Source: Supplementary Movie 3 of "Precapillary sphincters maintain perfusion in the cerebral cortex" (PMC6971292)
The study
The authors use two-photon microscopy in mouse cortex to examine precapillary sphincters, sites where a mural (vessel-wall) cell encircles a narrowed lumen as a first order capillary leaves a penetrating arteriole, and ask what they do in blood flow control.

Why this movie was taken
It is part of the whisker pad stimulation experiments in anaesthetised NG2-dsRed mice. Red is dsRed in NG2-expressing mural cells; green is FITC-dextran in the vessel lumen. The whisker pad is stimulated electrically in a 20 s train; the word STIMULATION appears on some frames. The whole volume is imaged repeatedly (9-10 planes, 3-4 µm apart, each stack within 1 s) and projected into one image, so that focus drift is not mistaken for a diameter change. There is one panel, with a clock in seconds. The end of the video shows the volume rotated around the x-axis, at baseline and at a time point linked to stimulation, so changes there are changes of viewing angle and the clock may not advance. Scale bar 10 µm.

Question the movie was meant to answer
Does the width of the lumen change at the sphincter and in the neighbouring vessel segments around whisker pad stimulation, and if so how and when?

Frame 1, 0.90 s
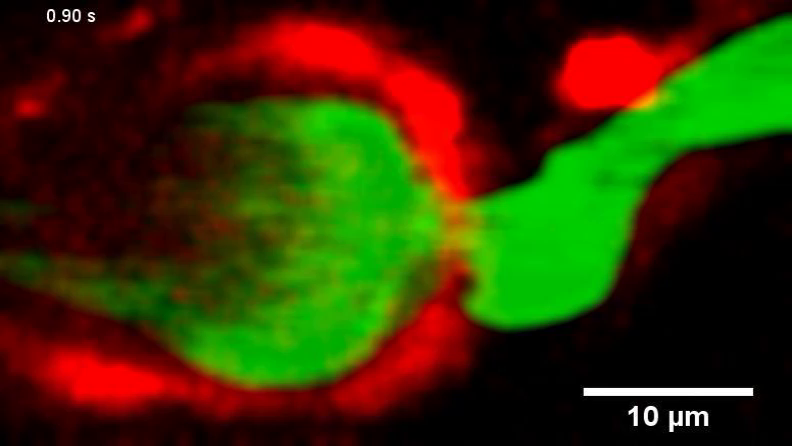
The penetrating arteriole, which carries blood down into the cortex, gives off a first order capillary here, and the mural cells at the branch point set how much blood enters it. NG2-dsRed marks these contractile cells as a thick coat around the arteriole, whose FITC-dextran-filled lumen is about 17 µm across. At the branch the dsRed-positive wall closes in from both sides and overlaps a thin, weak bridge of plasma dye only about 3 µm wide, as expected if a mural cell encircles the lumen: the precapillary sphincter. Just beyond it the lumen opens into a bulb of roughly 8-10 µm, then narrows to a capillary of about 5-6 µm with a compact dsRed-bright body on its wall, probably a pericyte soma.

Because resistance rises steeply as radius falls, this short neck can throttle flow into the whole downstream bed. In other work, active neurons and their neighbours release signals that relax mural cells, so whisker pad stimulation should test whether the sphincter opens, and whether it does so together with the arteriole, bulb and capillary.

No stimulation is marked yet, so this is the baseline. The neck is narrow but still holds dye, which suggests resting tone without full closure; a single frame cannot separate active contraction from fixed anatomy.

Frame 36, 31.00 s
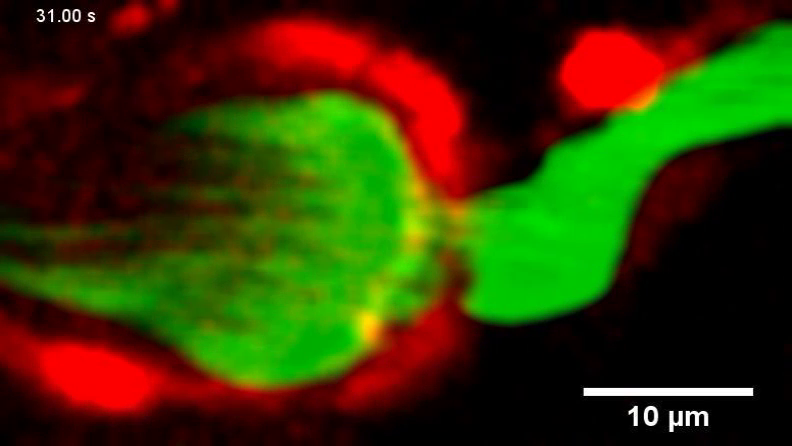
The arteriole, bulb and sphincter hold a steady resting tone through this half minute. The arteriole lumen stays near 17 µm, the bulb near 8 µm, and the sphincter neck remains a bridge of plasma dye about 3 µm wide enclosed by dsRed-positive wall. The capillary is less still: its lumen narrows slowly by about half a micrometre, which probably reflects spontaneous drift in tone, since nothing is marked as stimulated up to 31 s. The neck's narrowing thus persists over tens of seconds and is not a brief contraction caught by chance, although maintained tone and fixed wall structure could both explain it.

Dye in the neck brightens and fades without a lasting trend. At 31 s more dsRed overlaps the arteriole's edge beside the neck, but the lumen edge, bulb and capillary have hardly moved, so this is not a constriction; brief motion between the planes of one stack could produce it. Uneven dye within the arteriole probably reflects passing red cells, which exclude FITC-dextran, and should not be read as diameter change.

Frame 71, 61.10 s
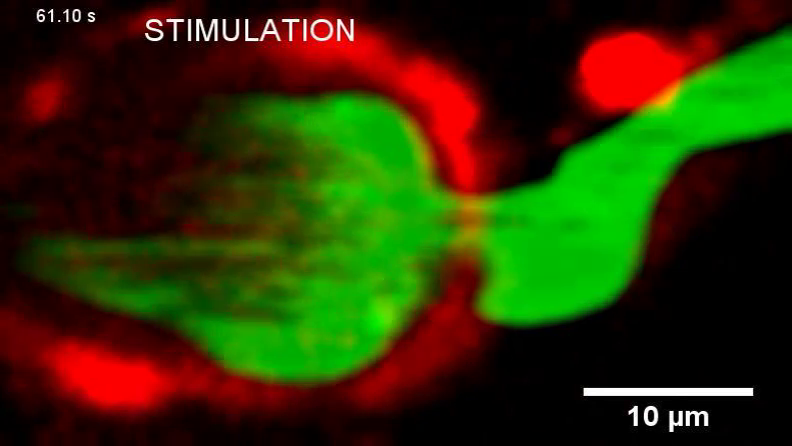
Whisker pad stimulation has just begun, at about 60 s, and the mural cells have not yet clearly relaxed. The arteriole lumen remains near 17 µm, the bulb and capillary keep their calibre within the frame-to-frame variation, and the neck is still a bridge of about 3 µm where dye overlaps dsRed-positive wall. Any dilating signal from active neurons has therefore either not arrived or not yet lowered contractile tone enough to measure.

Near stimulation onset the arteriole's branch-side edge, bulb, capillary and probable pericyte soma all shift by a little under 1 µm in the same direction, so this is tissue displacement and not vasodilation. The strong dsRed overlap along the arteriole's edge seen at 31 s persists to about 36 s, is gone by 41 s and returns briefly at 53 s, with no lasting change in the neck; it comes and goes without stimulation.

Short dark streaks cross the neck and bulb intermittently, probably red cells passing through, which suggests that the resting sphincter restricts flow without blocking it.

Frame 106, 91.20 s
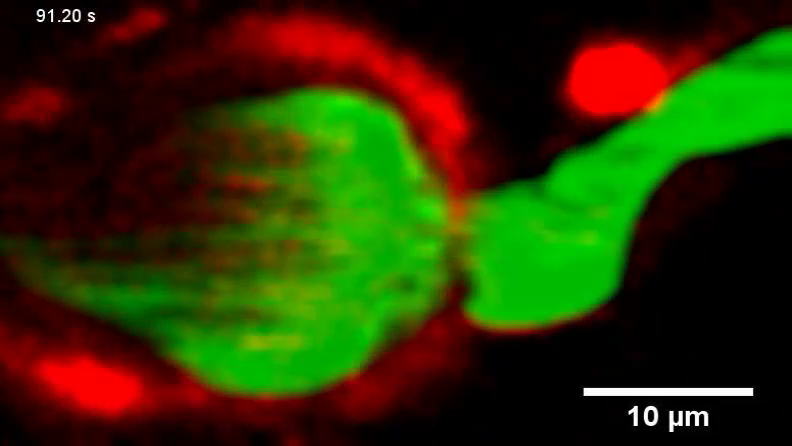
The arteriole, sphincter and capillary all widen during whisker pad stimulation, so mural cells along the whole entrance probably relax. The arteriole lumen grows from about 17 µm at 61 s to 19 µm at 66 s and holds near 19.7 µm from 68 to 86 s, outlasting the train, which ends at 80 s, by some six seconds; it is back to about 18 µm at 91 s. The capillary widens from about 5 to 5.6 µm over the same period and has largely narrowed again by 91 s, while the bulb stays near 8 µm. Signals from active neurons probably lower calcium in the contractile cells. Such dilation of all segments, with the bulb responding least, is reported at other precapillary sphincters (PMC12634987).

The sphincter's dye bridge flickers too much to judge from one frame, but its average width rises from about 3.1 to 3.6 µm between 65 and 94 s. By the inverse fourth-power rule, that would nearly double flow through the neck at constant pressure. The arteriole also bulges about 1 µm toward the bulb, which shortens the neck. Part of the wider bridge could come from this reshaping, rather than from the sphincter's own muscle.

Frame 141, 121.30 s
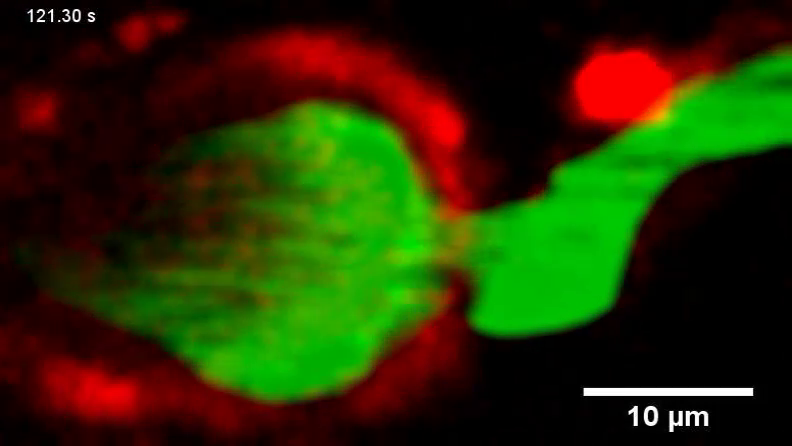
The mural cells overshoot as they regain tone, so the whole entrance becomes narrower than before stimulation. The arteriole lumen falls from about 18 µm at 91 s to 17 µm by 97 s and 16.6 µm from 101 to 116 s, about 3% below rest. The bulb narrows from about 8.1 to 7.6 µm and the capillary from about 5 to 4.6 µm, with a stronger reduction, 12-14%, where the capillary leaves the bulb. As the tissue has drifted by only about 1 µm and every segment narrows together, this is a post-stimulus constriction and not movement. Calcium in these contractile cells may rise above its resting level, or the dilating signals may fall below theirs; the movie reports neither.

The sphincter takes part. Its dye bridge, about 3.6 µm wide until 94 s, averages only 2.8 µm from 94 to 116 s, often faint and overlapped by dsRed-positive wall. Passing red cells add flicker to single frames, but do not explain narrowing that lasts twenty seconds and coincides with the other segments. By 121 s the arteriole is back near 17 µm and the neck near 3 µm, while the bulb and the capillary's start still lag.

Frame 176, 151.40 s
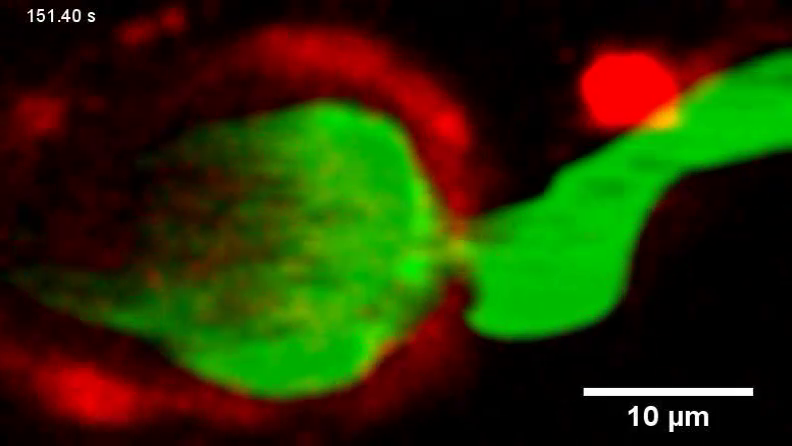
The mural cells are coming out of the post-stimulus constriction and settle again at their resting tone. The arteriole lumen has returned to 17-17.5 µm from 121 to 151 s, slightly above its starting width but with no second dilation. The bulb recovers from about 7.8 to 8 µm and the capillary from about 4.7 to 5 µm, so the smaller segments regain their calibre some seconds after the arteriole. Contractile calcium has therefore probably returned to its baseline range.

The sphincter remains narrow but varies. Dye forms a thin strand at 126 s, weak parallel strands at 131 and 136 s with dsRed between them, a faint bridge at 141 s, and a bridge of about 2-3 µm at 146-151 s. Passing red cells and dsRed-positive wall projected over the lumen could both produce this pattern. Averaged over time the neck is about 2.9 µm wide, recovering toward its resting 3.1 µm. Single faint frames this late are thus ordinary flicker, and differ from the sustained narrowing between 94 and 116 s.

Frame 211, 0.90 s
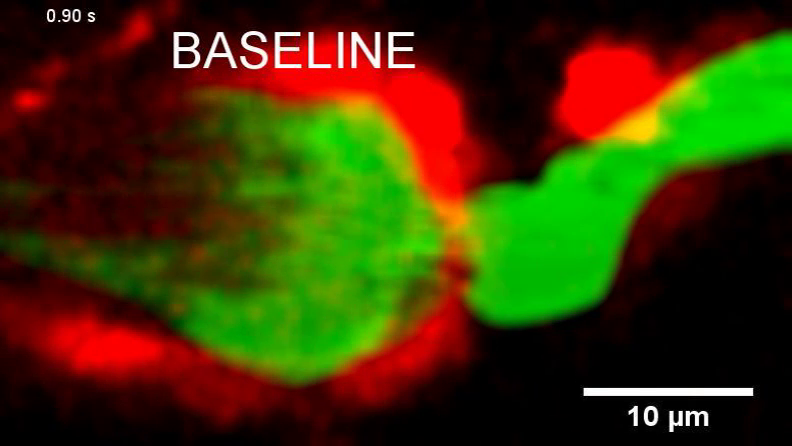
Through 176 s the mural cells hold their resting tone: the arteriole lumen stays near 17.5 µm, and the bulb and capillary keep their calibre, almost two minutes after stimulation began. The sphincter neck is back to about 3.1 µm on average and still flickers without a trend, with dye in paired strands at 156 s, clearer at 171 s and faint at 176 s. The faint neck at 176 s continues into a dark streak in the bulb, which fits red cells displacing plasma dye as they pass.

The movie then returns to the baseline volume for rotation, so the shifted outlines and apparent bulb shape are not vascular responses. From this view, a thick dsRed-bright mass lies along the arteriole's shoulder and tapers onto the neck, with dsRed also on its opposite side. This is probably the body and processes of a mural cell embracing the narrow lumen. Its greater brightness may reflect projection or display scaling, and the earlier volume had also faded less, so it does not indicate rising NG2 expression or contraction.

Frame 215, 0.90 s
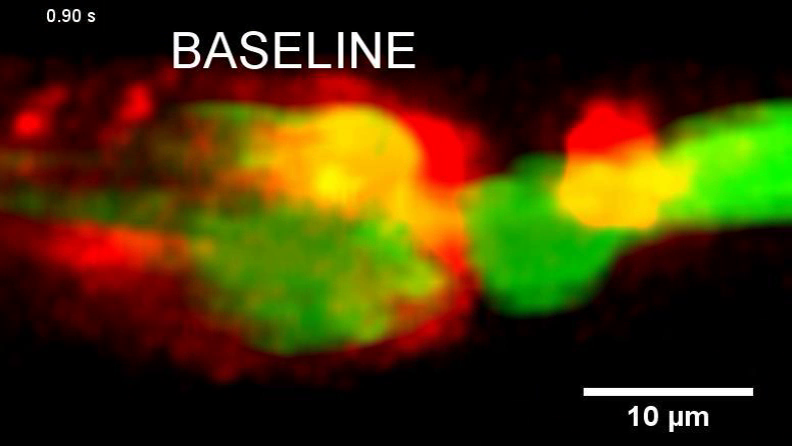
Nothing physiological happens here: this is one baseline volume seen from a changing angle, so the flattening of the arteriole and bulb and the growing dye-dsRed overlap are neither constriction nor dye entering mural cells.

The tilt shows how these cells sit on the vessel. The mural cell body beside the sphincter comes to project across the arteriole's shoulder, so it probably lies at a different depth from much of the lumen and curves over its wall. Its dsRed-positive extension continues onto the neck, and dsRed remains on the opposite side too. A narrowing that stays wrapped from several angles strengthens the case for a mural cell encircling the lumen, although blur in depth prevents tracing a closed ring.

The probable pericyte soma also projects over the bulb-capillary junction, with a short extension along the capillary, as expected of a cell body bulging from the wall. This anatomy could support active control of the neck, but does not show contraction.

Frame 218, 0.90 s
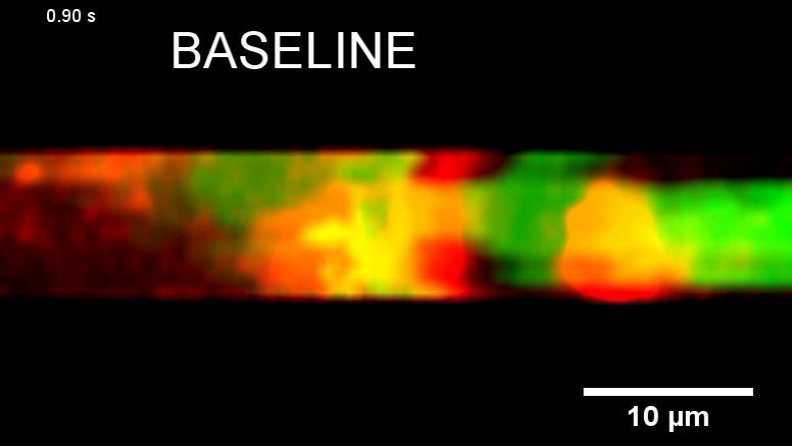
Blood flow and mural tone are not changing here: the same baseline volume has turned to a nearly side-on view. The arteriole's flat edges are probably the limits of the imaged depth, as expected of a penetrating vessel running on beyond the stack, so its thinness says nothing about its calibre.

This angle adds the depth dimension of the sphincter. DsRed-positive wall lies on both depth faces of the neck, with overlapping dye between them. Together with the wall seen on both flanks in the earlier view, this makes encirclement by a mural cell more convincing, although coarse depth sampling still leaves the ring unproven.

The mural cell body by the arteriole's shoulder and the probable pericyte soma both lie toward the same depth face. The soma now protrudes beyond the dye there, which supports a cell body sitting outside the lumen. The bulb still separates the two cells, so sphincter and capillary could be controlled separately, but that is a guess from anatomy.

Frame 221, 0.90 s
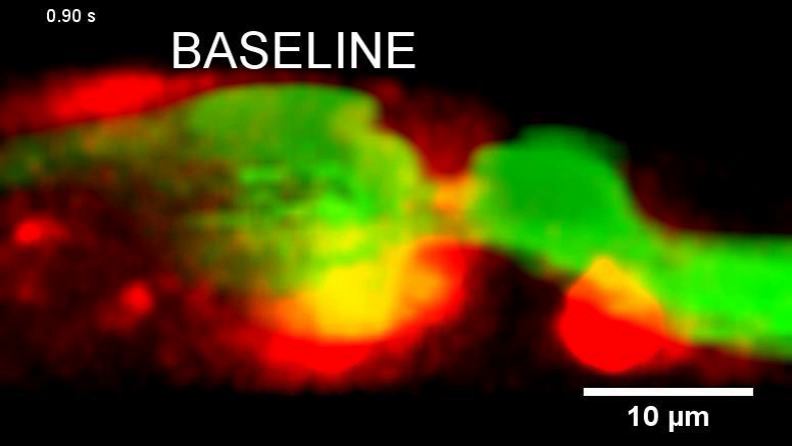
The vessel itself is unchanged, as the same baseline volume turns past side-on. The apparent reopening of the arteriole and bulb is therefore a change of angle, not vasodilation.

The sphincter separates arteriole from bulb again in this view, as a neck of dye overlapping dsRed, roughly 2-3.5 µm across, with dsRed-positive wall on both flanks. A neck that looks narrow from well-separated angles is probably constricted around much of its circumference, rather than being a flattened slit seen edge-on. This strengthens the case for encirclement, though coarse depth sampling blurs the true cross-section.

The probable pericyte soma now sits mostly clear of the dye, in the angle where bulb meets capillary, tapering along the capillary wall. This confirms that its earlier overlap with dye was projection. The mural cell body likewise emerges along the arteriole's flank and continues to the neck, so one cell could probably control the branch entrance. A still volume cannot show it contracting.

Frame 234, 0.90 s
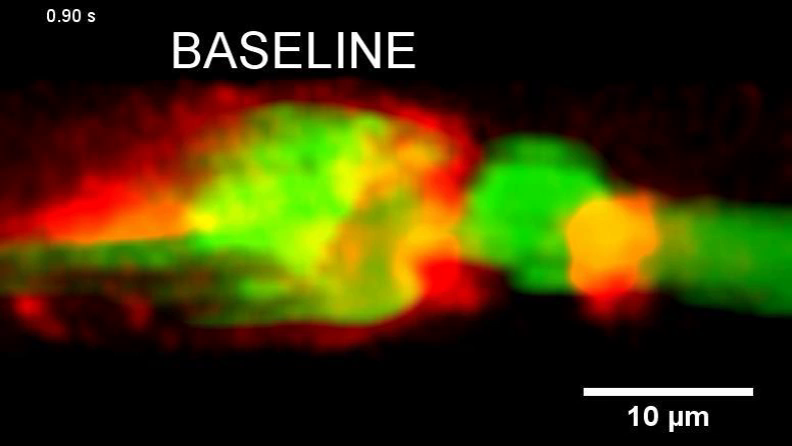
Nothing physiological happens here, because this is still the frozen baseline volume, now turned through a broad view and back toward side-on. The arteriole's swelling to about 17 µm and later flattening are changes of angle; the broad view simply recovers the resting calibre.

In the broad view, the mural cell body forms a curved dsRed-positive band around the arteriole's shoulder, outside the dye, ending at a neck about 3 µm wide with dsRed on its other flank too. This supports a cell that grips the branch entrance. The probable pericyte soma lies clear of the bulb and against the capillary wall, so it probably serves the capillary rather than the sphincter.

Farther back along the arteriole's opposite flank, an elongated dsRed-bright body lies just outside the lumen, probably another mural cell, although NG2 also marks oligodendrocyte precursors. The dsRed now covering the neck is projection, not closure.

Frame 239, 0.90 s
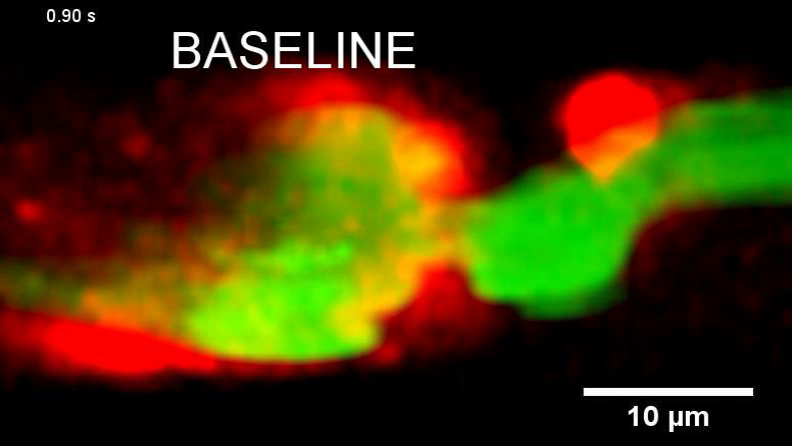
No vessel dilates or constricts here: the baseline volume turns through side-on and opens again, so the arteriole's broadening is a change of angle.

The sphincter's wall organisation holds through the turn. DsRed-positive wall stays on both sides of a dye-dsRed bridge roughly 3-3.5 µm across, consistent with a mural cell around the neck. The side-on volume is only about 8 µm thick, against the roughly 24-36 µm expected from 9-10 planes, but depth does not look compressed: the probable pericyte soma is about 6-7 µm deep, close to its width, and the capillary about 5 µm. The volume therefore seems cropped and rendered roughly in proportion, so a neck narrow from tilted views too is evidence for narrowing around much of the circumference, within the limits of depth blur.

The elongated dsRed-bright body along the arteriole moves from overlapping the dye to lying outside it, still pressed along the flank. That makes a mural cell somewhat more likely, without excluding an oligodendrocyte precursor. The probable pericyte soma likewise clears most of the dye and tapers into the bulb-capillary angle, where it is well placed to act on the capillary entrance, though no contraction is shown.

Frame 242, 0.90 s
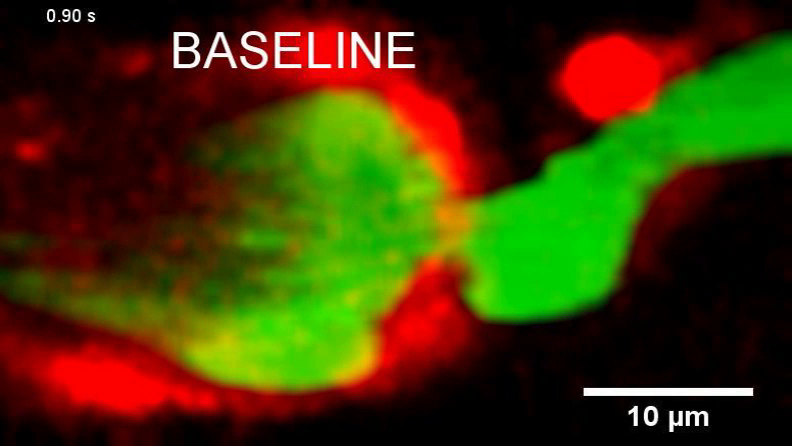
Nothing physiological happens here: the frozen baseline volume turns back toward its broad face. The arteriole's apparent widening from about 15 to nearly 18 µm is a change of angle, not a loss of mural tone.

The mixed dye-dsRed signal over the arteriole's shoulder separates into a dye-filled lumen with the mural coat along its edge, so most of that overlap was projection. It persists at the sphincter, where dsRed lies across a dye bridge about 3 µm wide and on both flanks. This still fits a mural cell encircling the neck. The probable pericyte soma now clears the bulb and touches only the capillary wall, which favours a local role at the capillary.

The elongated dsRed-bright body along the arteriole's flank is now separated from the dye by a dimmer dsRed band, probably vessel wall. I would therefore withdraw my suggestion that its position favours a mural cell; an oligodendrocyte precursor beside the vessel remains possible.

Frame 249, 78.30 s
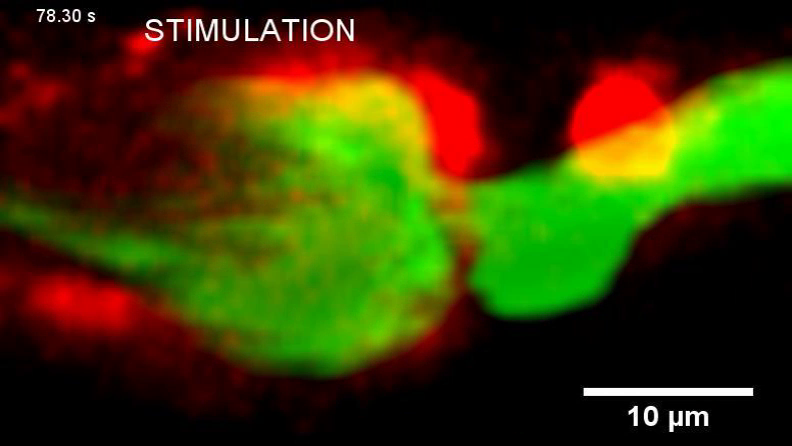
The arteriole's mural cells are relaxed in this second still volume, taken at 78.30 s during whisker pad stimulation, within the plateau of dilation seen earlier. Compared with baseline in matching broad views, the lumen is about 20 µm across instead of 17 µm, and its branch side is rounder. The dsRed-positive wedge below the neck is dimmer, but its signal had been fading steadily since before stimulation, so this is probably bleaching and says nothing about stretching or expression.

The sphincter neck shortens as the arteriole bulges toward the bulb. In the first broad view its dye bridge is about 4 µm wide, against 3.4 µm at baseline, which agrees with the average widening seen over time, though other angles vary. The bulb keeps its calibre. The capillary looks unchanged against this baseline volume only because it happened to be wide at 0.90 s; relative to the half minute before stimulation it had widened.

The arteriole's later flattening, and the probable pericyte soma overlapping the capillary, come from rotation and not from renewed tone.

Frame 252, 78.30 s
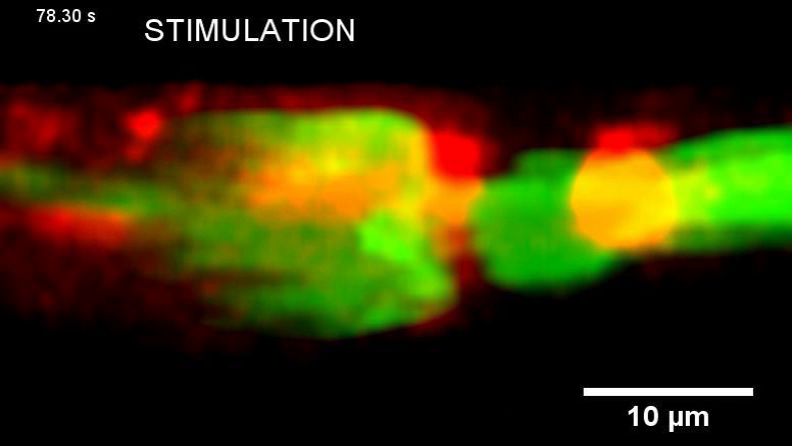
The arteriole stays dilated but its tone does not change here: this is the single volume at 78.30 s turning toward side-on, so the lumen's apparent drop from about 18 to 13-14 µm is a change of angle, not recovering tone.

The sphincter keeps its mural wrapping while the arteriole is relaxed. As the view tilts, dsRed-positive wall comes to overlap the dye in the neck and continues from the mural cell body at the shoulder, with more dsRed on the opposite flank. The cell therefore probably still grips a dye-filled passage, though depth blur prevents judging whether it has loosened. The arteriole's bulge stays only about 1 µm from the bulb beside the neck; that spacing lies along the rotation axis, so the tilt does not create it, which supports a neck genuinely shortened by dilation.

The probable pericyte soma, still about 6 µm across, swings over the bulb-capillary junction as it did at baseline, giving no sign of its own response.

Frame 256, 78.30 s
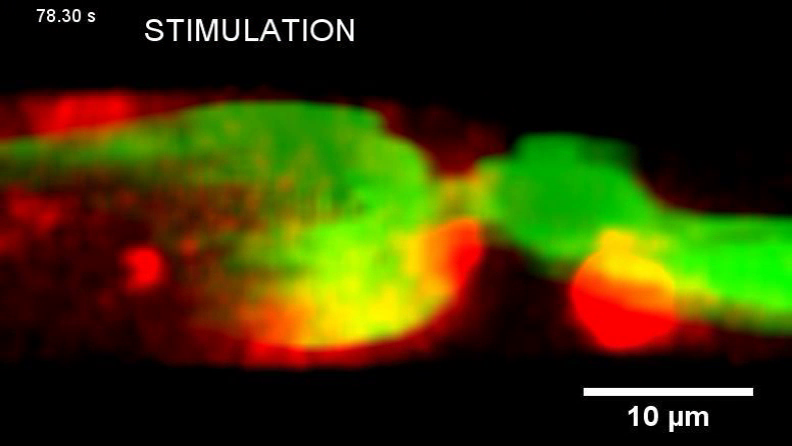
The arteriole's tone does not change here: its single dilated volume turns through side-on and opens again, so flattening to about 8-9 µm and widening to 14-15 µm are changes of angle. Side-on, the stack is about as thin as the baseline one, so its depth limits hide any dilation in that direction.

From this opposite tilt, the sphincter reappears as a bridge about 2-3 µm wide where dye overlaps dsRed, with bright mural wall curving from the arteriole's shoulder on one flank and dimmer dsRed on the other. Baseline necks at similar tilts looked roughly 2-3.5 µm wide, so the cell probably still holds the entrance narrow while the arteriole is relaxed, and a small opening could be missed.

The probable pericyte soma, still about 6 µm across, comes partly clear of the dye against the capillary wall, as at baseline, giving no sign that it moved or changed shape.

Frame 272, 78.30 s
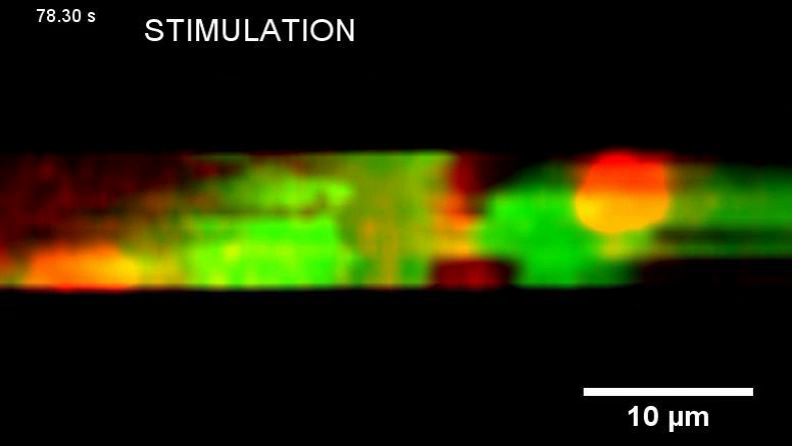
The arteriole's mural tone does not change here, because the frozen volume at 78.30 s turns through its broad face and back to side-on. The lumen's widening to about 20 µm and flattening to 8 µm are changes of angle, although the broad face again shows the dilated calibre.

The sphincter is still wrapped while the arteriole is relaxed, but in the broad face it looks less tight. From behind, its short dye bridge is about 3.5-4 µm wide, against 2.7-3.4 µm at most matching baseline angles, which supports partial opening. Side-on, dsRed-positive wall lies on both depth faces of a mixed dye-dsRed bridge only about 2.5-3 µm deep, much as at baseline, so a mural cell probably still encircles it. Depth blur may hide an opening in that direction.

At some tilts the mural cell beside the neck appears as a thick band outside the dye, so its body has not thinned visibly with the dilation.

The elongated dsRed-bright body ends at the depth face opposite the probable pericyte soma, but its identity remains open.

